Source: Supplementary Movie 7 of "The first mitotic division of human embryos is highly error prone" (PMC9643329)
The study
The authors film chromosomes in living, never-frozen human embryos donated to research, to follow the timing and fidelity of chromosome segregation in the first mitotic divisions.

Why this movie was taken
Most embryos in the study had the zona pellucida removed and were stained with the DNA dye SiR-DNA. As a control for possible effects of either step, a few embryos deselected from IVF treatment (delayed fertilisation, no pronuclei seen at the clinical check) were instead injected with mRNA encoding histone H2B-mCherry, which labels chromosomes. This is one of them, embryo 3471. Single greyscale panel, apparently shown with inverted contrast (dark = H2B-mCherry signal). Spinning disk confocal, 48 optical sections 1.5 µm apart, a stack every 15 min according to the methods; whether the movie is a projection is not stated. The printed clock appears to be hours:minutes; it is absent from the first frame and reads 05:00 in the last. No scale bar is visible in the frames supplied.

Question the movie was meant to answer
How do the chromosomes behave during the first mitotic division in an embryo labelled this way, and what do the nuclei look like afterwards?

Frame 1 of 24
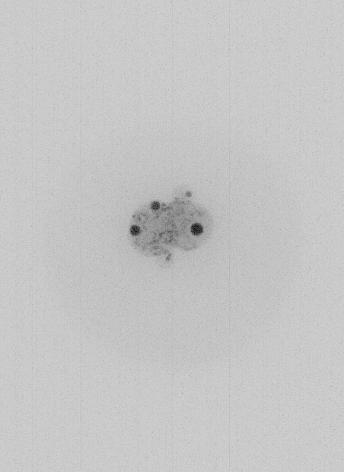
This is a human zygote, a single large cell whose cytoplasm shows only as a faint haze of unincorporated H2B-mCherry around the nuclei. Maternal and paternal genomes normally occupy separate pronuclei, which replicate their DNA, meet near the cell centre and condense their chromosomes. After the envelopes break down, a spindle gathers both genomes and separates sister chromatids into two nuclei. From other work, this division is slow and error-prone in human embryos, and lagging chromosomes can form micronuclei. The movie asks how it proceeds with histone rather than a DNA dye marking the chromosomes.

The zygote has not yet divided: two rounded, overlapping nuclear territories lie pressed together, most likely the apposed pronuclei, which would mean they formed after the clinical check. Their diffuse H2B-mCherry is still confined within smooth outlines, so the envelopes are probably intact. Uneven clumps and short threads, densest in one territory and toward the contact zone, suggest chromatin beginning to condense, in late G2 or prophase. The few compact spheres are probably nucleolus precursor bodies that have taken up excess histone, though dense chromatin is possible. Two small bodies outside the main outlines, each a spot within a faint halo, may be micronuclei or nuclear lobes predating this mitosis.

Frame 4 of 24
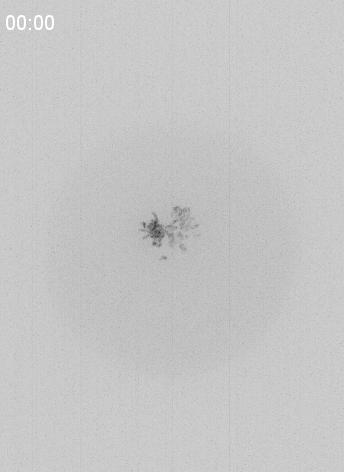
The zygote has entered mitosis: both pronuclear envelopes have broken down and the chromosomes are drawing inward. Condensation built up gradually first, as chromatin resolved into beaded threads and clumps near the pronuclear edges and contact zone. Breakdown then came within a single sampling interval: the smooth outlines and confined diffuse H2B-mCherry are gone, presumably because unbound histone dispersed into the cytoplasm. The clock reads 00:00, apparently set to this event.

The spheres faded slightly, then vanished at breakdown, which favours nucleolus precursor bodies holding excess histone over dense chromatin.

Separate rod-like chromosomes now form two adjoining groups, one a compact rosette and the other looser and fainter, so the parental genomes have probably not yet mixed. Early spindle microtubules are probably gathering them. One small chromatin piece lies apart, near the former lower small body, and may derive from it or from a peripheral chromosome. The upper body is no longer distinguishable.

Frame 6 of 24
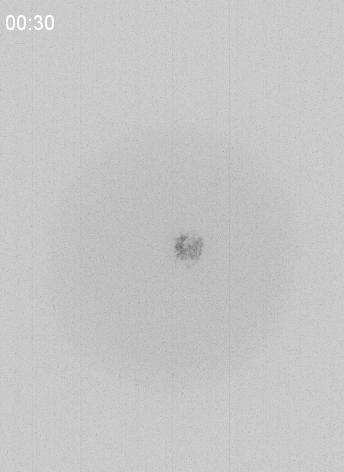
The zygote is in prometaphase, and its two chromosome groups are being gathered into one, presumably by microtubules of the assembling spindle. Most of the inward movement came in the first 15 minutes: the loose group compacted to roughly the size of its neighbour, yet the two stayed distinguishable side by side. By 00:30 they form a single mass with a pale notch between them, and the whole assembly has shifted a little within the cytoplasm.

The first group's side still looks slightly denser, so the parental chromosomes have come together but may not have intermixed. In other work, mammalian zygotes, including human ones, can first build a separate microtubule array around each genome, which would fit this; no spindle is labelled here.

No thin plate is evident, so either alignment is incomplete or a plate is seen obliquely. The outlying chromatin piece probably joined the mass, appearing first as a trailing strand; a faint speck just outside may be its remainder.

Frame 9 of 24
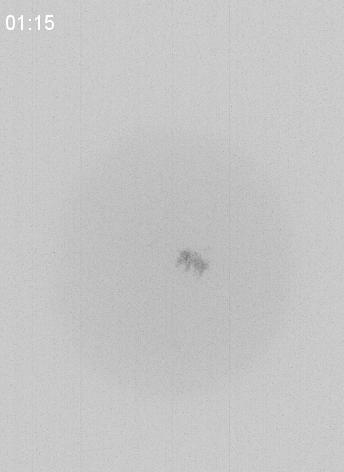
The zygote is aligning its chromosomes, and by 01:15 they look like an irregular metaphase plate still being built. The deep notch between the two groups filled in by 00:45 as they became one mass. That mass changed little until 01:00, then narrowed into a short oblique band in the last 15 minutes. Kinetochore microtubules and chromosome motors are probably drawing centromeres toward the spindle equator. A spindle turning a tilted plate more edge-on could look similar, and the two may be combined.

Several chromosomes or their arms still project from one side of the band, and a very faint speck lies off the other, so alignment seems incomplete. No sister sets have separated; unattached kinetochores may be holding back anaphase through the spindle checkpoint, though that checkpoint is inefficient in early mouse embryos (PMC10965688).

The two groups have not wholly blended. At 00:45 a paler seam still parts a denser group from a fainter one, and a weaker dip remains midway along the band at 01:15. The parental chromosomes may therefore still lie side by side on a shared equator, although one label cannot identify them. The earlier outlying speck is no longer separately visible and may have joined the mass.

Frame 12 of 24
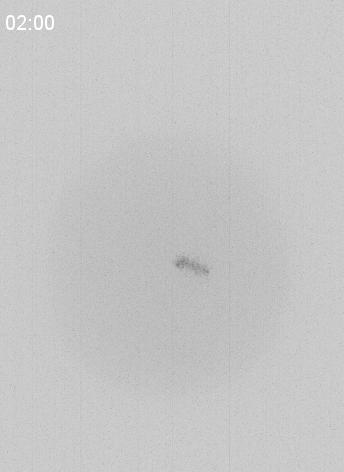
The zygote has now pulled its chromosomes into a true metaphase plate, seen nearly edge-on. The projecting chromosomes or arms were mostly drawn in by 01:30. The band then thinned more gradually until 02:00 while keeping roughly the same length, which fits chromosomes moving along the spindle axis onto its equator. This progressive tightening makes continued alignment the likelier main cause, though some plate rotation may contribute.

The faint speck beside the band is no longer detectable; it may have joined the plate or become too dim to see. The plate's edges remain slightly ragged, as expected if arms extend outward while centromeres align, so one poorly attached chromosome could go unnoticed.

One end is still denser, possibly a remnant of the two original groups or just greater overlap of chromosomes in depth. Sister chromatids have not visibly separated two hours after envelope breakdown, so cohesin probably still holds them together while attachments mature and the anaphase-promoting complex is not yet fully active.

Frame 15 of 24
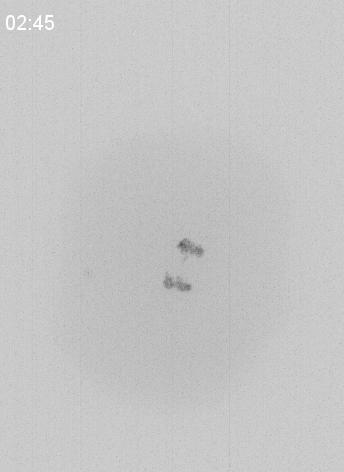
The zygote has entered anaphase: the sister chromatids have parted into two sets that are now compacting. The plate thickened into an oval with a paler interior by 02:15, so cohesin cleavage by separase, following activation of the anaphase-promoting complex, probably began between 02:00 and 02:15. The sets then separated quickly by 02:30 and more slowly afterwards, probably by kinetochore microtubules shortening and the spindle elongating. They moved at right angles to the band, which confirms it was a plate seen nearly edge-on.

Faint strands trailing between the sets at 02:30 have mostly been drawn in, but a small piece still lags just behind one set. It could be a late arm or a lagging chromatid, and might form a micronucleus if it stays apart. Both sets have a denser end on the same side and a partial cleft, perhaps preserving the plate's two-part organisation.

A very faint speck far out in the cytoplasm is of uncertain origin. No cleavage furrow is evident.

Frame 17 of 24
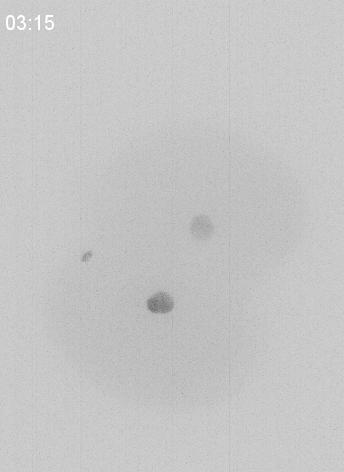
The zygote has gone through telophase and is dividing into two cells. By 03:00 both chromatid sets had lost their ragged, cleft outlines and become smooth, rounded bodies, as expected when chromosomes cluster, begin decondensing and are enclosed by new envelopes. The two nuclei also moved apart faster than in late anaphase, more than doubling their spacing in 30 minutes. Spindle elongation probably contributes, along with the daughter cells separating: the cytoplasmic haze indents at 03:00 and forms two lobes by 03:15, each holding one nucleus, so an actomyosin furrow is presumably constricting between them.

One nucleus abruptly paled while swelling little, so a shift in depth is likelier than DNA loss or much faster decondensation. The lagging piece persisted beside this nucleus at 03:00 but is now undetectable, either absorbed or out of view.

A compact body has appeared at the embryo's edge near the cleft, close to the earlier peripheral speck. It is probably polar body chromatin brought into view by the shape change, though displaced embryonic chromatin cannot be excluded.

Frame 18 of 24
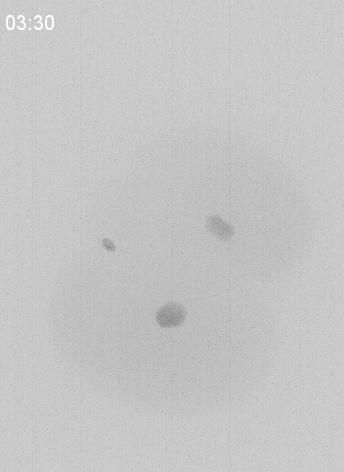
The two daughter nuclei are entering interphase, and their chromatin is probably decondensing as the new envelopes import protein and expand. The nucleus that stayed dense at 03:15 has grown by about a quarter in outline, is rounder and is about a third paler. This fits the same H2B-mCherry spread through a greater volume, although its total signal has also fallen by roughly a fifth, so it may have begun to sink deeper. Its sister is still the paler of the two but has recovered part of the signal it lost, which supports depth rather than DNA loss as the cause of its earlier paling. It now looks oblong with a lighter central groove, which could be a turned, flattened nucleus or a lobed one inherited from the cleft chromatid set.

The nuclei moved only about 15% farther apart, so the fast separation is ending. Both cell lobes persist, but the haze is too faint to show whether cytokinesis is complete.

The small chromatin body turned and moved inward beside the cleft, farther than the general drift of the embryo. A polar body settling into the furrow would fit, though chromatin within a cell remains possible. No micronucleus is visible beside either nucleus.

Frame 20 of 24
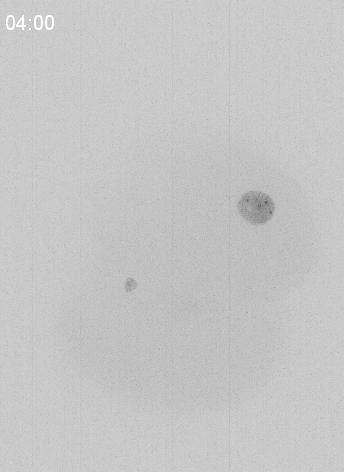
The visible daughter nucleus is growing as an interphase nucleus: it is round by 03:45, then about a third larger in outline by 04:00, with a smooth edge and a few dense foci in more even chromatin. Import of protein and membrane addition probably drive the swelling, while the foci may be heterochromatin or chromatin around nucleolus precursor bodies. Its earlier pallor and groove were therefore mostly a matter of depth or orientation, and a lasting lobed nucleus now looks unlikely.

Its sister lost about two thirds of its signal by 03:45 and is only a faint, blurred smudge at 04:00, although its cell remains. It is most likely leaving the imaged depth, as chromatin loss would not be expected this fast. The opposite changes in the two nuclei suggest that the daughter cells are rolling or tilting after cleavage.

The small chromatin body keeps moving along the cleft, turning and paling, which still fits a polar body. The visible nucleus has no micronucleus beside it; its sister is too faint to assess.

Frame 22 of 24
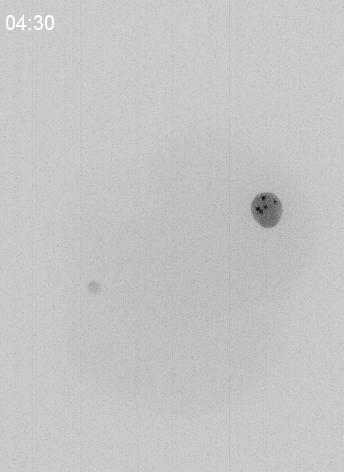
The visible daughter nucleus is gaining H2B-mCherry signal without its outline growing. It darkens at each time point, and its total signal nearly doubles in 30 minutes, while its outline turns more oval and is about a tenth smaller than at 04:00. Continued histone import could explain the gain, but a rise toward better-imaged depth could too; the smaller oval may be a turned, non-spherical nucleus.

Its five or so foci intensify even more, becoming sharp, compact bodies. They lie scattered at 04:15 and mostly toward one side by 04:30, two of them touching; as their number is unchanged, movement or rotation is likelier than merging. The spheres in the pronuclei looked similar and vanished at envelope breakdown, so these are probably nucleolus precursor bodies re-forming and taking up excess histone; compact heterochromatin remains possible. No micronucleus is visible beside this nucleus.

The sister nucleus is no longer detectable, so its shape and any micronuclei cannot be judged. The cells' cytoplasmic haze now overlaps more, as expected if they are still rolling. A paler cytoplasmic lobe also stands out beside the cleft, perhaps part of a tilted daughter or a fragment. The small chromatin body moves outward toward the embryo's edge, rounding and paling while the nucleus gains label, which fits a polar body no longer sharing the cell's histone pool. In mouse, protein exchange with the second polar body appears to end by the two-cell stage (PMC9337984).

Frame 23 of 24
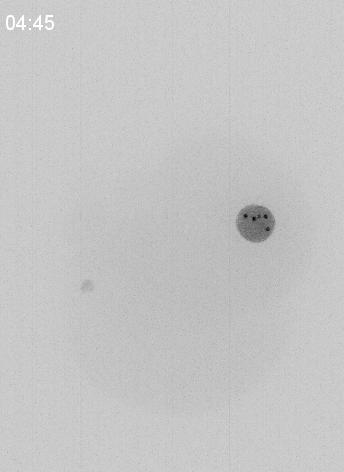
The visible daughter nucleus now presents a larger face: its outline is about a third larger than at 04:30 and has gone from oval to nearly circular. Its overall H2B-mCherry density has hardly dropped, so its total signal rose by about a quarter. This fits continued histone import as the envelope expands, but a nucleus that is not quite spherical turning its broad side toward the viewer would add to the change, and a shift in depth could contribute.

About five foci remain, now rounder and more separate, in an arc across one half of the nucleus. Their similar number favours rearrangement or nuclear rotation over merging, and their round shape still fits nucleolus precursor bodies. The nucleus has also shifted toward the embryo's interior, perhaps by centring within its cell or further rolling of the cells.

No micronucleus is visible beside it, and its sister remains undetectable. The small chromatin body drifts slightly farther outward and pales, still consistent with a polar body.

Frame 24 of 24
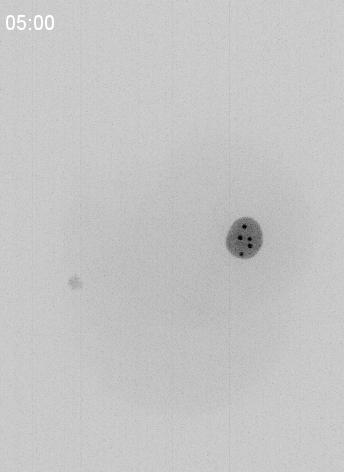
The visible daughter nucleus remains in interphase and has probably turned rather than grown. Its outline went from nearly circular back to oval while its area rose only a few percent, and H2B-mCherry density is much the same. This favours the earlier idea of a non-spherical nucleus seen from changing angles, so some of the apparent swelling by 04:45 may also have been orientation.

The five foci persist without visible merging but now spread along the nucleus's long axis instead of forming an arc, and the faintest has become distinct. Rotation could explain much of this, though independent movement is possible. They still fit nucleolus precursor bodies. The nucleus continues shifting inward as the presumed polar body moves outward, looking more irregular.

By five hours after envelope breakdown, this daughter has one smooth-edged nucleus with no visible micronucleus, so the lagging piece left no detectable trace here. Its sister remains undetectable, so the movie cannot establish that both daughters ended with normal nuclei.

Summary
A human zygote must bring two parental genomes onto one spindle, separate sister chromatids and rebuild a nucleus in each daughter cell. Here, H2B-mCherry first marked two apposed pronuclei with condensing chromatin and dense spheres. Both envelopes had broken down by 00:00, leaving two adjoining chromosome groups. These compacted, formed one mass by 00:30, and became an irregular plate by 01:15 and a tight one by 02:00, presumably under microtubule and motor forces.

Anaphase probably began between 02:00 and 02:15, when cohesin would be cleaved. Two sets were clearly apart by 02:30, with a small piece lagging behind one. Smooth, rounded nuclei were present by 03:00, and the cytoplasm formed two lobes by 03:15, though complete cytokinesis was not shown. One nucleus then enlarged and gained H2B-mCherry signal about fourfold between 03:45 and 05:00, probably through import with some change in depth, and formed about five compact foci. Its sister faded from 03:45, was a faint smudge at 04:00 and undetectable from 04:15, probably because the cells rolled it out of the imaged depth.

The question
The movie answers this partly. With H2B-mCherry, the chromosomes completed a recognisable, bipolar first division: congression (frames 4–9), plate formation (frame 12), anaphase (frames 13–15) and two nuclei in two cell lobes (frames 16–17). Segregation was not flawless, because a small piece lagged at 02:45–03:00. It then became undetectable, either absorbed or out of view.

Afterwards, the daughter on the lagging side had one smooth nucleus with about five foci and no visible micronucleus (frames 20–24). The other nucleus was smooth at 03:15 but later lost. A separate small chromatin body near the cleft is probably a polar body, but this was not proved. Chromosome counts cannot be read, and one embryo cannot show that dye staining or zona removal has no effect.

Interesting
1. The two chromosome groups were parted by a notch at 00:30, a paler seam at 00:45 and a faint dip at 01:15; the plate kept a denser end, and both anaphase sets had a cleft. The parental genomes may congress separately and stay partly unmixed, as dual spindles in bovine zygotes would allow (PMC8563290). I am moderately sure of the early separation, but not of parental identity. Imaging tubulin and kinetochores, plus a parent-specific chromatin mark, would test this.

2. Dense H2B-mCherry spheres vanished at envelope breakdown, and smaller foci formed in the daughter nucleus. Nucleolus precursor bodies may store excess histone, or overexpression may drive it there. I am fairly sure of the cycle, less of their identity. Co-imaging nucleophosmin, varying mRNA dose and staining endogenous H2B would help.

3. Two small bodies lay outside the pronuclei before mitosis, and one chromatin piece lay apart at 00:00. Pre-existing micronuclei might feed chromosomes late into the spindle and cause lagging. Another H2B-mCherry embryo of the study (Supplementary Movie 8) shows a separate small nucleus giving one isolated, slowly congressing chromosome, followed by lagging. Confidence is still low here, since the lagging piece was not traced to these bodies. Faster three-dimensional tracking with lamin and centromere markers, then single-cell sequencing, would test it.

